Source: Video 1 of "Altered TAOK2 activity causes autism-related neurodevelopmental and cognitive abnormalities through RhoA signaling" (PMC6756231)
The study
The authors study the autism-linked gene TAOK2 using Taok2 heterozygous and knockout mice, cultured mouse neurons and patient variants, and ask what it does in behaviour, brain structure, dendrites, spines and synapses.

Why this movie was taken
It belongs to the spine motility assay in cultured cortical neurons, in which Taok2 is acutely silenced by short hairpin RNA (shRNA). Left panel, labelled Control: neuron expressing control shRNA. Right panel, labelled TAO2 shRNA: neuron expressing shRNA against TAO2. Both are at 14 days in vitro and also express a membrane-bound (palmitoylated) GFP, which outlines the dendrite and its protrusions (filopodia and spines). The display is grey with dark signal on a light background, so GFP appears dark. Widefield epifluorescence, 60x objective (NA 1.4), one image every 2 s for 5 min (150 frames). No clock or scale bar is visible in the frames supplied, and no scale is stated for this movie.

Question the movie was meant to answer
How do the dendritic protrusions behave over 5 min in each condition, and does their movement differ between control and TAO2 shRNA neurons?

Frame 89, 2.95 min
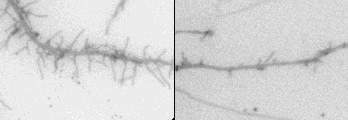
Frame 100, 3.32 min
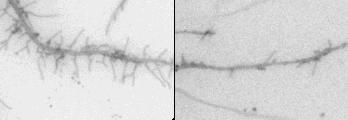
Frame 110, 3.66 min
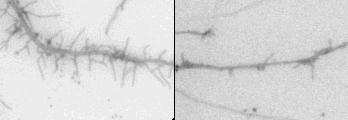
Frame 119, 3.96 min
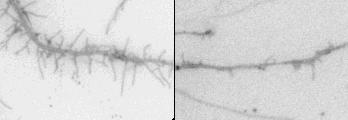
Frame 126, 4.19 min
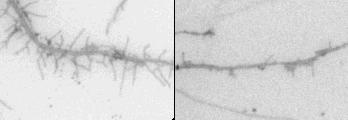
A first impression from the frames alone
A two-point bridge between filopodia slides toward the dendrite as one unit after a long pause. Frames: the side branch stays parked for about 2 min. Both its attachments then move from about two thirds to one third of the stem's length in roughly 25 s, while the stem tip stays still. Knowledge: retrograde actin flow and myosin can carry objects attached to filopodia toward the base. Inference: a clutch engages on both filopodia, or one filopodium pulls and the bridge drags on the other. The pause followed by a sudden move suggests switch-like coupling and not constant drag. This transport between neighbouring filopodia is not part of the background's length-based motility question.

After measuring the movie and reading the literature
Side branch slides down filopodium to dendrite
On one thin protrusion of one neuron, a side branch stayed parked for two minutes and then slid toward the dendrite in under half a minute while the protrusion kept its length; it had already moved inward twice before touching a neighbour, so that contact is not required for the movement.

Three things cannot be tested with these files: what drives the movement, whether the branch tip lets go, and whether the branch is joined to the neighbouring filopodium or only crosses it. The count is one branch on one cell.

What is seen is clear. A filopodium of the control dendrite carries a side branch. Kymographs show it parked to about a quarter pixel for two minutes, then moving toward the dendrite from frame 96. Fits near the two stems start at 95.6±0.3 and 96.1±0.3 and cover 8.1 and 6.6 pixels in 19-29 s. The bearing filopodium keeps its length and drift is negligible. The reader's core observation holds.

Two parts of its description do not. For the first 66 frames the branch has a free, hooked tip; a neighbouring filopodium grows out and meets it only at frames 67-68. And 2 of the 3 inward movements came before that contact: a small excursion at frames 12-18 and a run of 6.7 pixels at frames 22-26, faster than the later slide, with partial slip-back. Contact is therefore not required, and it was followed by 56 s without movement. Nor is the bridge a rigid unit: its tilt changes, the ends stop at different times, and the lag correlation is only moderate.

I favour, at about 50%, one filopodium drawing in its own side branch against a tip that holds for a time. Dendritic filopodia are known to contain branched actin with myosin-driven flow toward the base. Several measurements go against or do not help. With a guessed scale the slide is 17-38 nm/s, like HeLa filopodia (31 nm/s), but the early run is faster, and net flow in spines is far slower. The decelerating track also suits passive shortening. The base region darkens just before the slide. Tail withdrawal overlaps the slide but cannot be put before it. Simultaneous onset leaves the reader's coupling possible, though the neighbour grew outward meanwhile.

No repeat was seen in 0 of 2 other movies, checked coarsely. The paper's own panel, Supplementary Fig. 11h, shows this dendrite before and after without marking the event; Figs 4k,l and 6g concern other cells or pooled motility, and the passages read do not mention it. The nearest paper opened reports transient contacts between dendritic filopodia at 30 min intervals. What is left is a single well-resolved example of a mobile branch root, made of known ingredients. Actin plus membrane imaging, with myosin II inhibited and in 3D, would decide.

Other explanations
(a) Reader's switch-like clutch on both filopodia, or one pulling and dragging on the other. FOR: both ends start within about 2 s. AGAINST: 2 of 3 inward movements preceded contact; contact caused no slide for about 56 s; the neighbour grew outward during the later slide. About 15%.
(b) Passive shortening of a Y-shaped junction after its tip lets go. FOR: decelerating track, tail withdrawn. AGAINST: two earlier inward movements with the tip still in place. About 20%.
(c) Membrane or actin accumulation at the right stem's base draws the branch in. FOR: the region darkens from about frame 88-94, before onset. AGAINST: no such darkening at frames 22-26. About 8%.
(d) A third process, not a branch. AGAINST: it ends at the right stem and is free on the left in frames 1-66. About 5%.
(e) Drift, focus or splice artefact: checks argue against; under 2%.
Separate question, whether the branch is joined to the centre stem or merely crosses it: the tail ran past the crossing until frames 97-99 and the stem grew the opposite way, which favours crossing; the simultaneous onset does not decide. Untestable in widefield; I treat it as about even.

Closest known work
NEAREST OPENED: PMC3788765 (passages): filopodia of dendrites of cultured hippocampal neurons contact one another transiently, then detach and retract; most contacts last at least 1 h. Same: filopodium-filopodium contact. Differs: 3-7 DIV and 30 min frames; the passages describe no sliding branch. Left as new: one example, at 2 s, of a side branch's root moving along an unshortened filopodium.
PMC9998662 (opened, passages): dendritic filopodia hold branched actin and myosin II with base-directed flow (it cites Tatavarty 2012 and Marchenko 2017, not opened). A likely engine; no branch-root movement in the passages read.
PMC6689027 (opened, passages): myosin-II-dependent retrograde movement in HeLa filopodia, 31±5 nm/s, and tip detachment under pull. Other cell and cargo.
PMC2771285 (opened, passages): net retrograde flow of about 138 nm/min in spines; much slower than this slide, so it counts against simple spine-like flow.
PMC5478281 (opened, passages): tension-driven axon zippering; larger scale.
PMC2910478 (not opened, abstract only): filopodia and lateral motion at a leading edge.
Ten open-access searches found no exact match; weak evidence of absence.

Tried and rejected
Drift or duplicated frames: rejected. Stem shortening: rejected, tip fixed. Both ends held through the whole pause: rejected. Direct tracking of the crossing on the centre stem: failed, dropped. Lag correlation between the ends: broad and only moderate (0.55 at lag 0, 0.60 at lag 1), so neither tight unit motion nor a leading end is proved. Tail loss as trigger: not separable from displacement of the branch. A last search on filopodial tip tethering could not be run.

